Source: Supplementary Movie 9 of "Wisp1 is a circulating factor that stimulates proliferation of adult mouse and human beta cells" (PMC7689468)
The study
The authors look for factors in the blood of young mice that affect pancreatic beta cell replication, and test one of them, the secreted protein Wisp1. In one test, islets from adult (20-week-old) mice are transplanted into the anterior chamber of the eye of young mice with or without the Wisp1 gene.

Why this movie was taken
It is a check on the blood supply of the transplanted islets. The recipient is a postnatal day 16 Wisp1-/- mouse; companion movies show Wisp1+/+ recipients. The graft is imaged live in the anaesthetised mouse by confocal microscopy (25x water objective). Green: CFDA SE, a cell tracer dye loaded into the islets (the movie legend calls this channel insulin). Red: rhodamine-dextran, for blood vessels. Single panel, two-colour overlay. The legend says 7-10 consecutive frames; this file has 5. The methods describe optical sections every 300 nm; whether successive frames differ in depth or only in time is not stated. No clock; frame interval and days since transplantation not given for this movie. Scale bar 100 µm.

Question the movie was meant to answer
Are there labelled blood vessels in the islet graft in this recipient, and how are they distributed?

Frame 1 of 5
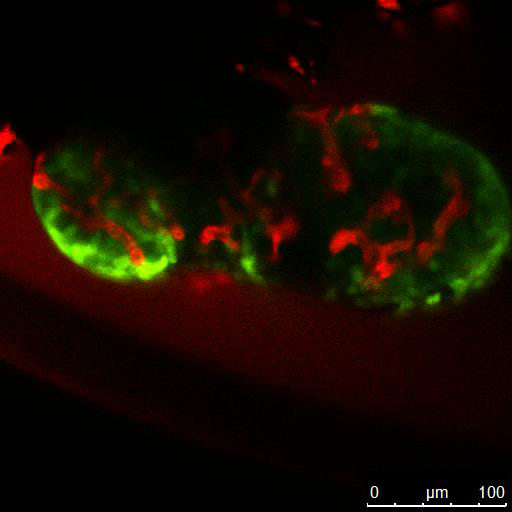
This graft is adult mouse islet tissue living in the anterior chamber of a young Wisp1-/- mouse's eye. In the pancreas, dense capillaries bring beta cells glucose, oxygen and circulating factors and carry insulin away. Isolation cuts that supply, and in other eye-graft studies it is rebuilt by host iris endothelium together with surviving donor endothelium [PMC8104082]. This movie asks whether that happened without host Wisp1, since poor perfusion could by itself limit beta cell replication.

The graft already has perfused vessels. Rhodamine-dextran fills branching channels roughly 9-12 µm wide inside both rounded islet bodies, and others in the weakly labelled tissue between them. In the larger islet they form a looped network beside a long channel; in the smaller one an oblique channel runs from the interior into the outer rim. These lumens are brighter than the surrounding fluid, so they are most likely joined to the host circulation. One vessel enters the larger islet from a branch point on its iris-facing surface, possibly a feeding or draining branch; brighter segments beyond the graft are probably iris vessels. Fainter dextran outside the islets probably lies in aqueous humour, after leakage.

CFDA SE marks loaded cells, not specifically insulin. Its strong rim, brightest toward the fluid, may reflect poor dye penetration or weaker light from deeper tissue, so the dim cores need not be dead or free of beta cells. One section cannot give total vessel density, flow or replication.

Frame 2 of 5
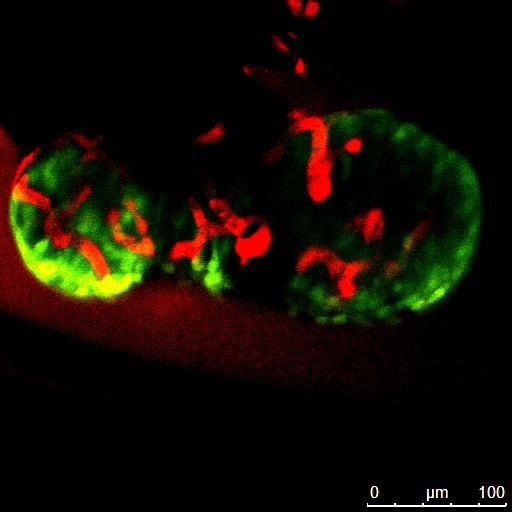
The graft's blood supply is the same network cut along a different plane. Both islets have shifted together, by an amount that grows from almost nothing near the iris vessels to nearly 30 µm at their fluid-facing edge. Such shear fits eye movement during scanning or the graft tilting on the iris, rather than growth or regression. The section depth has probably changed too: in the larger islet, the loop now appears as an arch with a forked branch and a separate piece, and the long channel near its far edge has faded to a fragment, as expected when curved capillaries leave the section.

In the tissue between the islets, segments that looked separate now join into a branched, dextran-filled tree. Its arms are about 8 µm wide and open into a swelling roughly 15 µm across, perhaps a small collecting vessel. The smaller islet shows a capillary ring around CFDA-labelled cells, and its oblique vessel still runs into the outer rim. Both islets and the bridge therefore remain perfused without host Wisp1.

Small dark gaps in some lumens could be blood cells excluding dextran, or tissue between vessels. The image contrast is higher here, which saturates vessels and blackens the fluid near the larger islet, so their brightness and apparent thickness do not show dilation, greater flow or loss of leaked dextran.

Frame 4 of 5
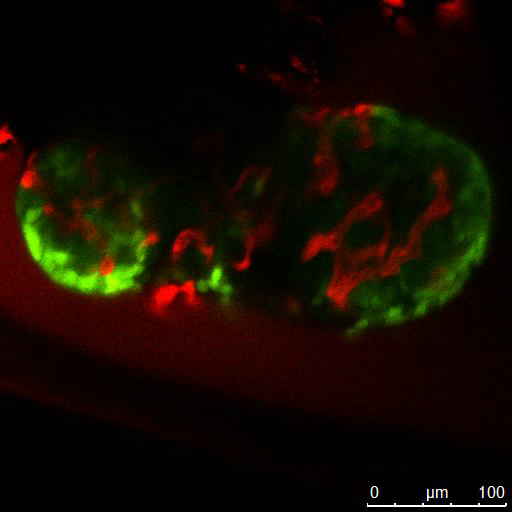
The larger islet's microvessels form one connected mesh through its core. The loop and the long channel seen in frame 1 have returned, now joined by a trunk of similar calibre, about 11 µm. Capillaries would hardly regress and rebuild this way within one imaging session, so this strengthens the reading that the section plane moved. Frame 3 is an exact copy of frame 2, so it records no further change. A few 300 nm steps could hardly change the view this much; the eye probably moved, or the frames are more widely spaced in depth.

The loop encloses tissue about 20-30 µm across, only two or three cells, so any endocrine cells there lie close to blood. Dextran in this dim core also makes a necrotic centre less likely. The inward vessel still approaches the surface segments it joined in frame 1, though their junction is fainter here; a neighbouring surface vessel sends its own short branch inward.

The bridge's tree has split into separate arches, and a bright vessel is now sharply in focus on its fluid-facing surface. Vessels in the smaller islet look sparse and faint, apart from round profiles near its edge, one of them in the CFDA-labelled rim where the oblique vessel ended. Sectioning or weaker signal explains this better than lost perfusion, but flow is not measured.

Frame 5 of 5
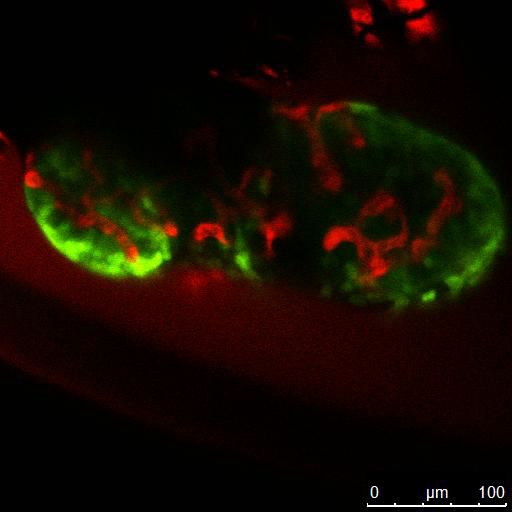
The same perfused network has come back into nearly the plane of frame 1, so the sparse vessels of the last frame were a matter of section and not lost supply. In the smaller islet, the dextran-filled channel about 10 µm wide again runs obliquely from the interior into the strongly CFDA-labelled rim. It ends near where the round profile lay in frame 4, which was probably this vessel cut across. Outer endocrine cells, as well as deeper ones, therefore lie near a perfused lumen.

In the larger islet, the inward vessel again joins surface vessels at a clear branch point, as in frame 1, which supports its reading as a feeding or draining connection without showing the direction of flow. The central loop and long channel remain, but the trunk between them has left the plane. The vessel on the bridge's surface blurs out likewise. The islets have regained their frame 1 outlines, while their iris-facing parts and the iris vessels lie about 15-20 µm to one side. This shear probably reflects eye movement during scanning, or iris movement beneath the graft.

Across the frames, perfused vessels reach both islets and the bridge without host Wisp1. Whether they match Wisp1+/+ grafts in density or flow needs measurement.

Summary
Adult islet tissue in the eye of a young Wisp1-/- mouse has a blood connection. Rhodamine-dextran reaches channels mostly 9-13 µm wide inside two islet bodies and the weakly labelled bridge between them. Such vessels would supply endocrine cells with oxygen, glucose and circulating factors and carry hormones away.

Without a clock, times are frame numbers. The five frames hold four distinct views, because frame 3 is an exact copy of frame 2. Frame 1 shows a loop and a long channel in the larger islet, and an oblique channel in the smaller one. In frame 2 the loop opens into an arch and the bridge vessels join. In frame 4 loop and long channel form one mesh, while the smaller islet's oblique channel leaves the section. Frame 5 closely repeats frame 1. The displacement between views changes steadily from the iris side to the fluid side, by up to about 30 µm, and is similar in both islets. This points to eye or graft movement and changed section depth, with no evidence of vessel growth or regression.

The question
The movie clearly shows labelled vessels in this graft, but answers their distribution only partly. Dextran-filled vessels lie in both islets and the bridge in all four views. Frame 4 best shows the connected mesh in the larger islet's core; frames 1 and 5 show the smaller islet's oblique vessel and the branch at the larger islet's surface; frame 2 shows the bridge's tree, at raised contrast that exaggerates vessel width. Vessels therefore reach both interior and edge, unevenly within any section. Two companion Wisp1+/+ grafts and a second Wisp1-/- graft also contain dextran-filled vessels. Host Wisp1 is not strictly required for perfusion here, although donor cells may supply Wisp1. Single sections, different planes and changing contrast cannot establish equal density or flow.

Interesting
1. Dextran fills the chamber fluid faintly in this eye and in both Wisp1+/+ companions, so its presence is not peculiar to losing Wisp1. It may come from iris or ciliary vessels through an immature or surgery-damaged barrier, or from the graft, since revascularised islet capillaries are fenestrated and engraftment can make eye capillaries leaky [PMC11381035]. Darker islet tissue between vessels does not decide this, because packed cells exclude dextran. Time courses with different dextran sizes, with and without grafts, would test it.

2. CFDA label is strongest in both islets on the side facing the fluid and weaker toward the presumed iris. Uneven loading or optical depth is likely; cell loss, host tissue ingrowth or dye dilution by division is possible. Confidence in any cause is low. Sections stained for insulin, Ki67 and host markers would help.

3. The bridge has branching vessels but few labelled cells, so it may be host-derived tissue carrying a vascular bed shared by both islets. In other eye grafts, host fibroblast-like cells ensheath islets and host endothelium rebuilds most of the vessels [PMC6890581]. This is a moderate-to-low confidence guess. Genetically labelled host endothelium, three-dimensional stacks and tracked blood cells would show vessel origin, connections and flow direction.

